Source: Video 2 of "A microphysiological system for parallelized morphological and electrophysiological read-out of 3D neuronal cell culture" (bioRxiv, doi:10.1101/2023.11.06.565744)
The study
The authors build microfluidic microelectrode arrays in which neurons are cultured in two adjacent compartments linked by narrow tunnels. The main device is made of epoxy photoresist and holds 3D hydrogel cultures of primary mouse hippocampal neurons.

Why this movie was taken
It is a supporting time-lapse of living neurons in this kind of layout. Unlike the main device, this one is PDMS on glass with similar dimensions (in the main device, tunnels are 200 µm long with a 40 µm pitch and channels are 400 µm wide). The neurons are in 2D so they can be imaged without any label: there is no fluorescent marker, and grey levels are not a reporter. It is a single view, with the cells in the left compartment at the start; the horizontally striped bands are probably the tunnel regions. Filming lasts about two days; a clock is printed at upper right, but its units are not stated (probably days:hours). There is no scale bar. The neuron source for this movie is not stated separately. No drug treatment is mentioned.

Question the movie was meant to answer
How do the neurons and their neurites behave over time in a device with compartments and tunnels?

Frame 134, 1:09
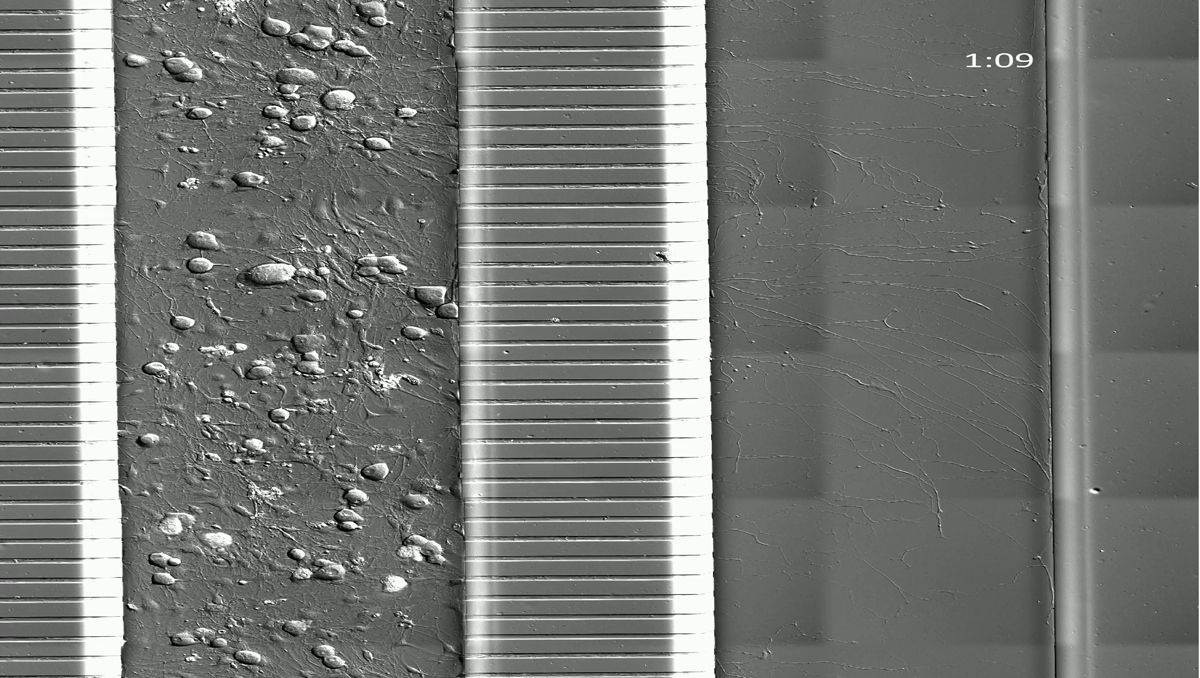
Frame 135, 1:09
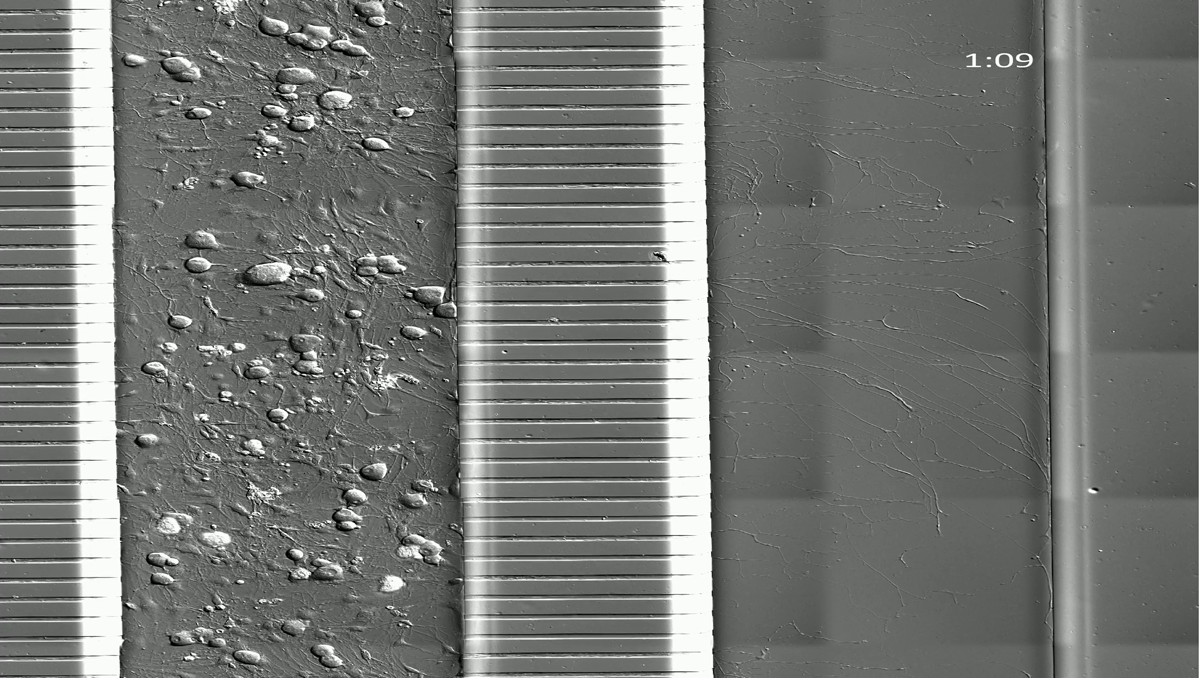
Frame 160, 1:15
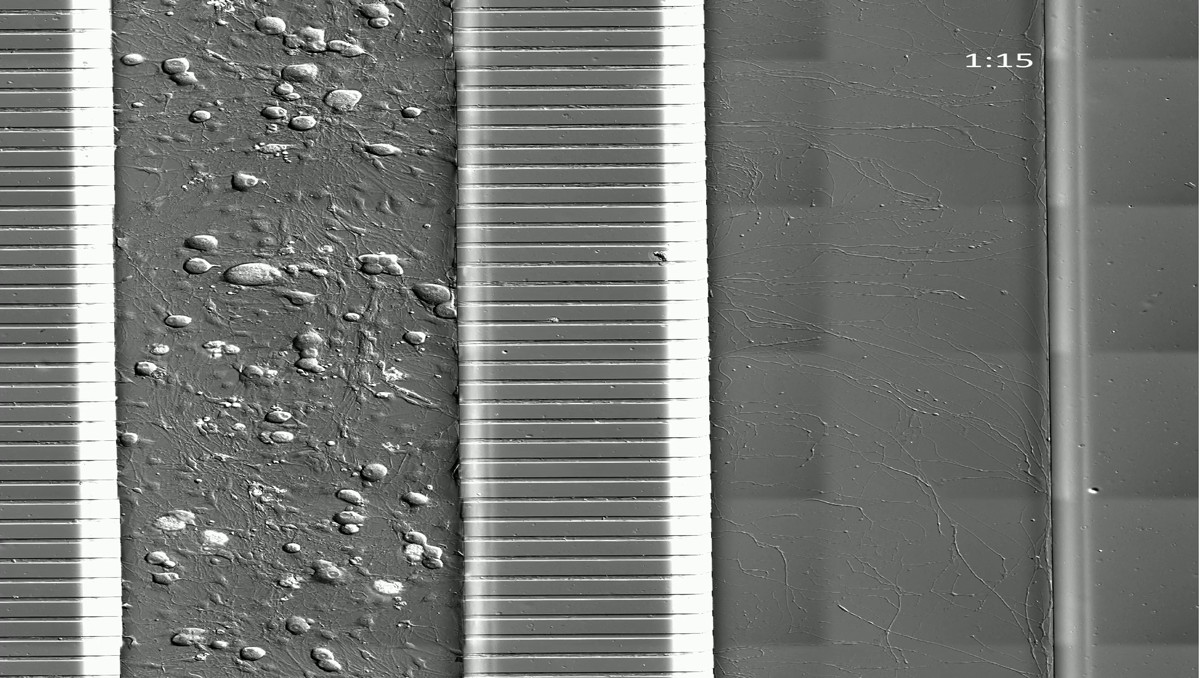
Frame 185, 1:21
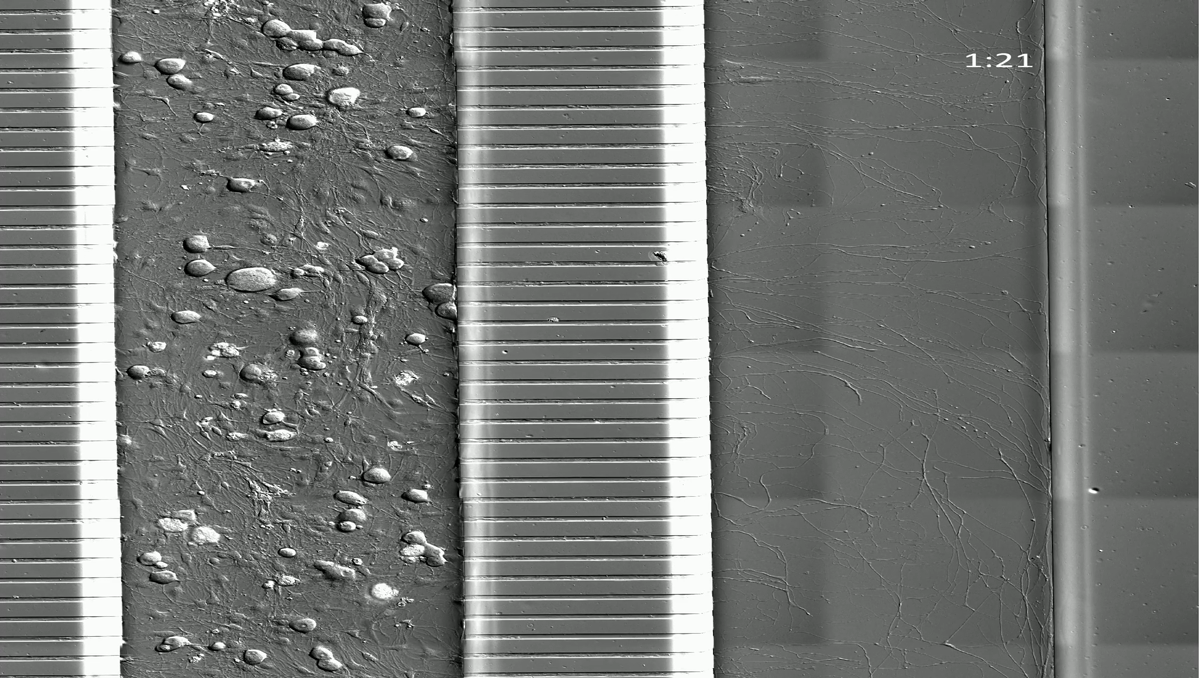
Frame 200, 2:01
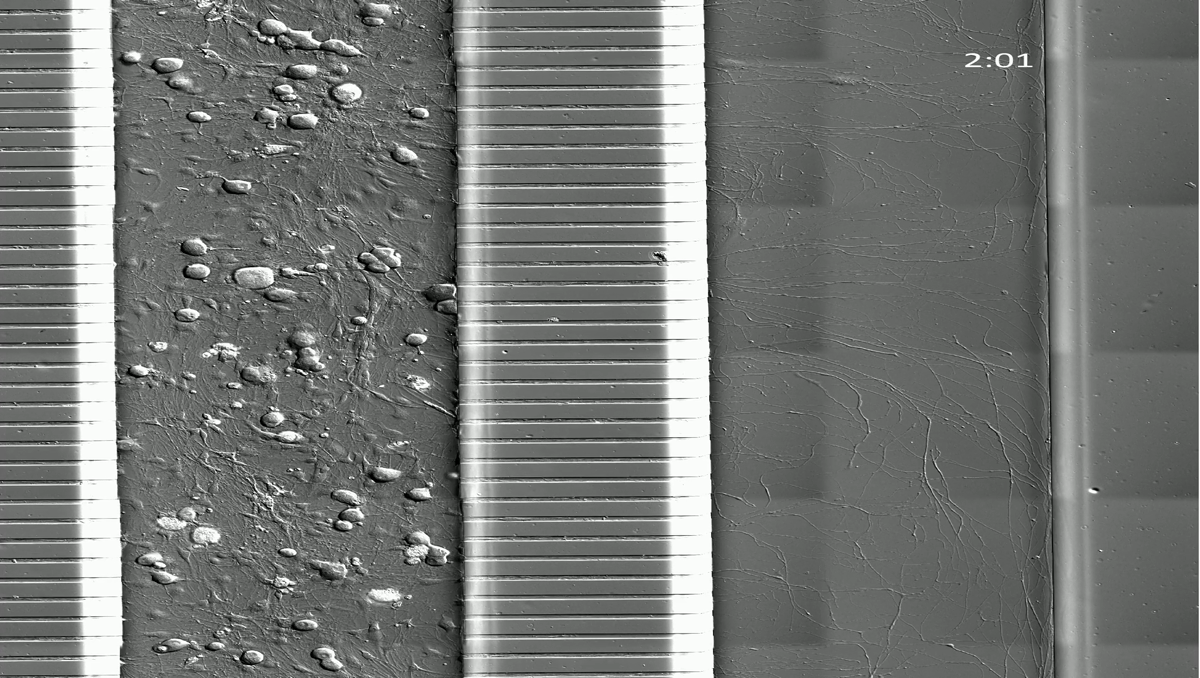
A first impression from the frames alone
Slender bodies follow the axons through the tunnels about a day after the pioneers and behave differently from one another. Frames: spindle-shaped bodies thicker than axons appear at three upper exits from about clock 1:18. One travels steadily along a track to nearly two fifths of the way across, one makes no clear net progress, and one broadens against an axon bundle. Established knowledge: Schwann cells and other glia migrate on axons, and sufficiently wide channels let nuclei through. Inference: the cells probably needed an axon track before crossing. The long delay could reflect track density, glial activation or slow squeezing of the nucleus.

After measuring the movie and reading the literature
Slender cells follow nerve fibres through tunnels late
About a day after the first nerve fibres, 3 slender cells in 3 of 34 narrow tunnels, probably support cells from the sensory ganglia, moved through steadily in 6-7 hours, so most of their day-long delay came before or at the tunnel entrance; support cells crossing such tunnels is already known.

What this movie cannot settle comes first. Nothing is stained, there is one culture, and no tunnel stays free of axon-like activity for comparison. Cell type, the reason for the delay and the need for an axon track are therefore untested.

What is seen is solid. Three slender bodies, in 3 of 34 tunnels, are absent from the far compartment at frame 160 and emerge between about frames 168 and 176. One follows an axon track to about two fifths of the way across, at 23 µm/h on average and accelerating. One stays near its exit. One spreads against an axon bundle and then slides along it, so it is not simply stuck. Distances assume the main device's dimensions and correct a sideways stretch.

Kymographs along the tunnels show each body moving steadily rightward before it emerges. Scored over all 34 tunnels, these three rank first, although the third by a thin margin. Each crosses the visible 198 µm in 6-7 hours at 28-32 µm/h, while it trails the first axon in its tunnel by about 24-28 hours. In all three, then, most of the delay precedes steady passage. Axons in the same tunnels advanced at about 21-36 µm/h by a fit without its own null, so cells and axons move at speeds of the same order.

One measurement cuts against a simple wait outside. In tunnel 4 the body began at only 10 µm/h, and a spindle-shaped cell had reached that mouth some 8 hours before steady transit. If it is the same cell, squeezing in at the entrance took hours. The other two tunnels do not decide. Axon density did not clearly select the tunnels: they rank 4th, 8th and 18th by a crude score.

The Fig. S7 legend says the culture is dorsal root ganglion, which usually carries Schwann cells, satellite glia and fibroblasts. The leading body is about 16 µm wide and leaves bare axons behind it, so a swelling or growth cone is unlikely. Schwann cell is the best guess, not a result.

The paper's searched text does not mention the cells, and Fig. S7 predates them. The phenomenon is known: PMC12190299 reports Schwann cells following axons through 3 µm high grooves in the first days, PMC3241675 a wave of them behind axons, and PMC10546878 treats crossing as contamination. What remains is a timing observation on three unmarked cells. The only other movie is an animation.

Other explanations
1. Fibroblast or satellite glia rather than Schwann cell: about 20%. Label-free images cannot separate them; C's flat spreading fits a fibroblast.
2. Axonal swelling, large growth cone or late fascicle front: about 10%. Against: B moves about 120 µm keeping its form, leaves bare axons behind and is far wider than they are.
3. Slow squeezing. Along the whole tunnel: about 5%, against the 28-32 µm/h transit in 3 of 3. At the entrance, adding several hours: about 30%; tunnel 4's slow start and early mouth visit support it, tunnels 3 and 9 do not decide. As the cause of the full 24-28 h: about 5%; the tunnel 4 spindle was first seen approaching at about frame 88, after most of that interval.
4. Axon density decides who crosses: weakly tested, not supported. Crossed tunnels rank 4th, 8th, 18th of 34 by a crude activity score; dense tunnels 0, 14, 7 had no crossing.
5. Drift, stitching or frame jump: excluded for the 3 bodies.

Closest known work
Nearest, opened: PMC12190299. Dissociated embryonic DRG in PDMS chambers with 500 x 10 x 3 µm grooves; within the first days axons cross and Schwann cells, but not neuronal bodies, follow along them. Same phenomenon. Left as new here: only a per-tunnel timing of 3 unmarked cells, not found in the passages read.
PMC3241675 (opened): sympathetic explants; axons first, then a wave of S100-positive Schwann cells in time-lapse; no tunnels.
PMC3445819 (opened): Schwann cells moving along sympathetic axons; no tunnels.
PMC10546878 (opened): Ara-C used in DRG chambers and absence of migrated endogenous Schwann cells checked; crossing treated as a contaminant.
PMC8621475 (opened): DRG axons cross from 24 h; no glial crossing in the passages read.
PMC13172567 (abstract only): astrocytes allowed through, neurites restricted.

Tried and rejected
Withdrawn: my earlier statement that the cells moved at the pioneer axon's speed. It rested on one axon read by eye; a fit gives 21.5, 23.9 and 35.8 µm/h for axons in tunnels 3, 4, 9, over part of the tunnel, so only the same order holds. That fit has no separate null, and many faint tunnels give implausible speeds at its search limit. A stricter axon-front detector found no front in any tunnel, including visible ones, so it was not used.
A best-path body tracker failed: null tunnels reached higher scores than tunnels 3, 4 and 9; its speeds were dropped for the straight-line score. Per-frame dark-band speeds in the first window are unusable in tunnels 3 and 9. First kymographs were swamped by stage shifts. Late bodies in tunnels 1, 15, 26 did not finish crossing and are not counted; only tunnel 26 beat the nulls in a check.

